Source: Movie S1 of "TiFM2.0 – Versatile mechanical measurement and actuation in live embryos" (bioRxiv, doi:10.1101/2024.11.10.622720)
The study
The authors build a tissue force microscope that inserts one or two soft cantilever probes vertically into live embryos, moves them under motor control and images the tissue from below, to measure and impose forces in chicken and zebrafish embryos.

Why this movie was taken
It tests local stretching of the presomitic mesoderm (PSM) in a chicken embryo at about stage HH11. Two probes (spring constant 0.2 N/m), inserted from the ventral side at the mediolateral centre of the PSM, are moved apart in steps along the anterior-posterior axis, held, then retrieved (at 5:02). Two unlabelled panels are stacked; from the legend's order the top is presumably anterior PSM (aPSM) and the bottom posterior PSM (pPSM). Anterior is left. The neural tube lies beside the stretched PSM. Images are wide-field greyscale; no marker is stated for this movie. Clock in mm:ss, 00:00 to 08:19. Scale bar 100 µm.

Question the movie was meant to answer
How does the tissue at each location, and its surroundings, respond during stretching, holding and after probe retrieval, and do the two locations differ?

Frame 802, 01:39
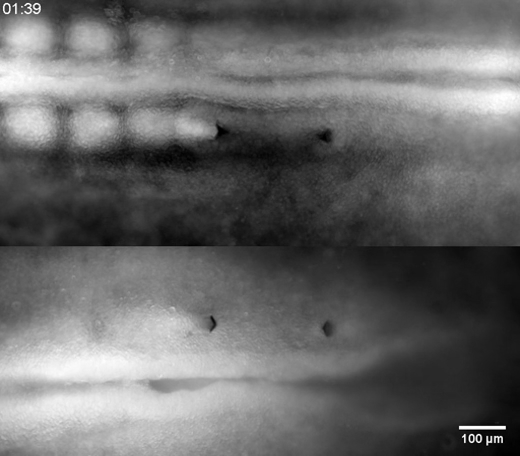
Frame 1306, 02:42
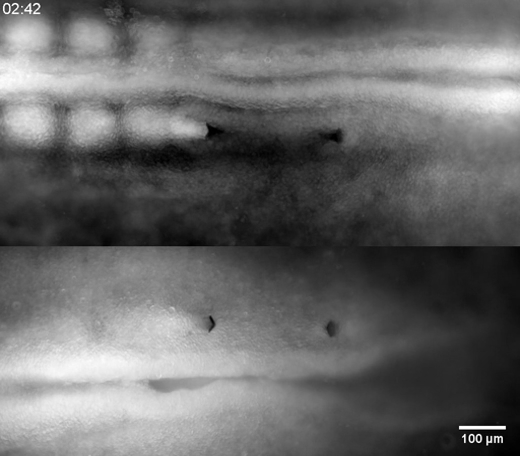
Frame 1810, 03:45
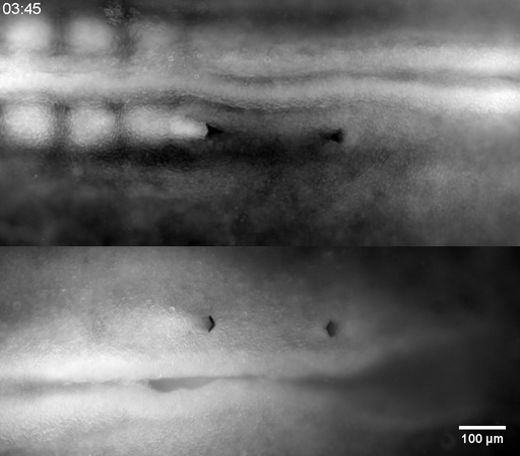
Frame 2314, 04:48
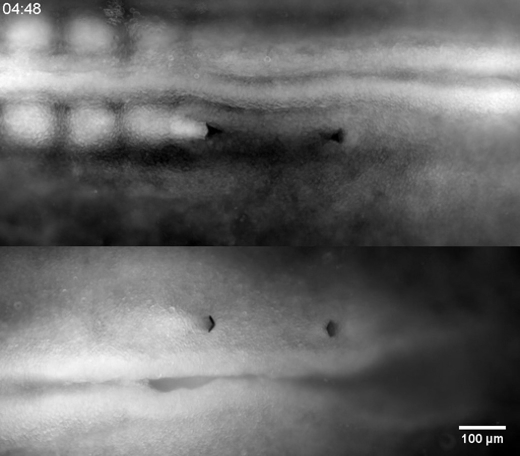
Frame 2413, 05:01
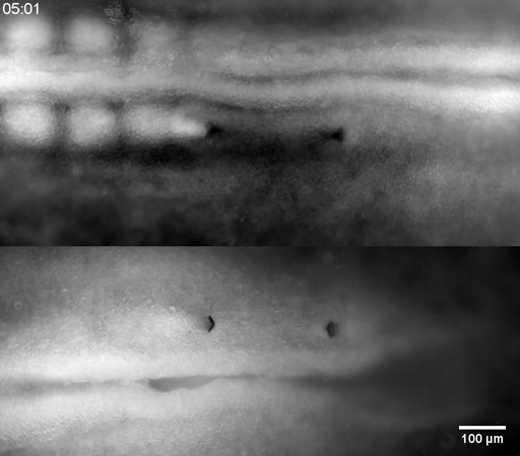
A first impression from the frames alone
The posterior neural midline keeps bending while the probes are nearly still, then fails to straighten after release. Seen, as measured in the notes: with probe separation steady near 258 µm, the midline moved about 2 µm per minute further toward the stretched side, to some 22 µm. About 20 µm of bend remained at 08:19, after the PSM marks had nearly stopped recoiling. In the aPSM the tube's bow largely flattened within about a minute of release. Inference: sideways deformation of the posterior midline has its own slower clock and is stored differently from axial stretch. Possible causes are plastic yielding of the softer open neural folds, slow matrix or fluid redistribution, or active contraction answering the load. Whole-embryo drift could contribute.

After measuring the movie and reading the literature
Stretching beside the neural tube leaves it bent
In one recording of a chick embryo, stretching and holding the soft tissue beside the rear neural tube made the tube's midline creep sideways for minutes after the stretch had almost stopped growing, and most of that shift was still there three minutes after the probes came out.

First, what is missing. This is one pPSM recording and one aPSM recording (1 of 1 each). The tests that would settle the cause - probe insertion without stretch, an unstretched embryo, other hold times, myosin inhibition, depth imaging - do not exist in the paper's movies, and none of the three others opened (S2-S4) repeats the assay.

The mesoderm strip beside the neural tube is pulled lengthwise and thins, and the tube is drawn toward it. The source paper says so and then follows only lengthwise strain. The sideways part is in the pixels. Between 120 and 298 s the probe gap grows 1.4%, yet the posterior midline moves from 16.6 to 22.2 µm; the rate is 1.9 µm/min absolute and 1.0 against a chord. A test run for this check measured the strip's width directly: it narrows 7.4±0.7 µm at 5 of 5 positions, against 0.9 in far-anterior tissue and 0.3 in the aPSM strip. Both edges move in.

The same test also went against a simple reading. Tissue behind the posterior probe, which is not being stretched, narrows 5.6 µm and keeps narrowing after release. A background convergence of the tail end may therefore supply much of the creep. In favour of the load, narrowing between the probes stops once they are gone.

Release is harder to read, because the image jumps about 3 µm and is refocused. By chord, 89% of the bend remains at 495 s; against the anterior midline alone it is 73% and still falling. Axial extension keeps 55 to 64%. So the bend is retained at least as well as the stretch, by an uncertain margin. 'Fails to straighten' holds for three minutes only.

The tissues do not recoil alike. Contralateral patches recover (4 of 4 at y=425), the probed-side wall does not, and the midline opening regains its width at 3 of 4 columns (visible also in Fig. 2A). This makes yielding of the neural folds less likely and storage in surrounding mesoderm more likely, by inference.

The anterior contrast is narrower than first stated: local curvature relaxes from 6.5 to 4.3 µm, but a broad sideways offset persists.

Plastic residue in this axis is known, and one of those studies saw PSM width unchanged in pulled embryos. What is left as new is a lateral time course, seen once. Tracking both strip edges, and tissue behind the probes, in the authors' five paired embryos would decide it.

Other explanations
1) Background convergence or swing of the posterior axis, independent of the load (about 25%). For: narrowing behind the probes in 3 of 3 positions, continuing after release; x=370 patches move 2-4 µm. Against: between the probes narrowing stops after release.
2) Plastic yielding of the soft neural folds (about 10%). Against: opening regains width at 3 of 4 columns, contralateral side recoils. For: x=215 does not regain width.
3) Focus and plane change (about 5% for the hold, in which sharpness is steady; about 3 µm uncertainty on the residual).
4) Active contraction answering the load (about 5%): no evidence, not excluded.
5) General axis shortening and widening after release (about 5% as main cause): x=80 to 370 ends about 20 µm shorter than at start; can mask straightening on the probed side.

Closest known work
Nearest: source preprint, Fig. 2 and 5 (opened): same recording, wall curvature and residual axial strain reported; lateral residual reported only for a directly pushed axis.
Nearest other paper: PMC11466625 (passages read): pulling or compressing the chick posterior axis leaves plastic length change, softer and more plastic posteriorly; pulled embryos keep PSM width while neural tube and notochord narrow. That speaks against assuming PSM narrowing, though its load is on the whole axis.
PMC10259510 (passages read): sustained axial load narrows posterior neural tube markedly and PSM little over hours.
PMC7108867, PMC9812792: abstracts only; coupling and stress relaxation in zebrafish.
Left as new: the lateral time course in one recording - midline creep at near-constant probe gap, and its high retention.

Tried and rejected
Midline traces by dynamic programming: pPSM long-chord and 495 s values unusable (path jumps to opening edge); aPSM wall trace clipped left of x=200, and the 320 s slit value corrupted by a trace jump; only other slit values are quoted. Raw before/after comparison rejected (retrieval jump, refocus). Wound detection at 495 s rejected (left mark jumped). Time constant not claimed: 124-276 s depending on reference. aPSM strip and control widths at 495 s rejected (NCC 0.44 and 0.24). aPSM posterior control is not flat in the hold (+2.8 µm), so panel-to-panel widths carry about 3 µm of uncertainty. First scale (46 px) replaced by 47; values from checks are up to 2% high.

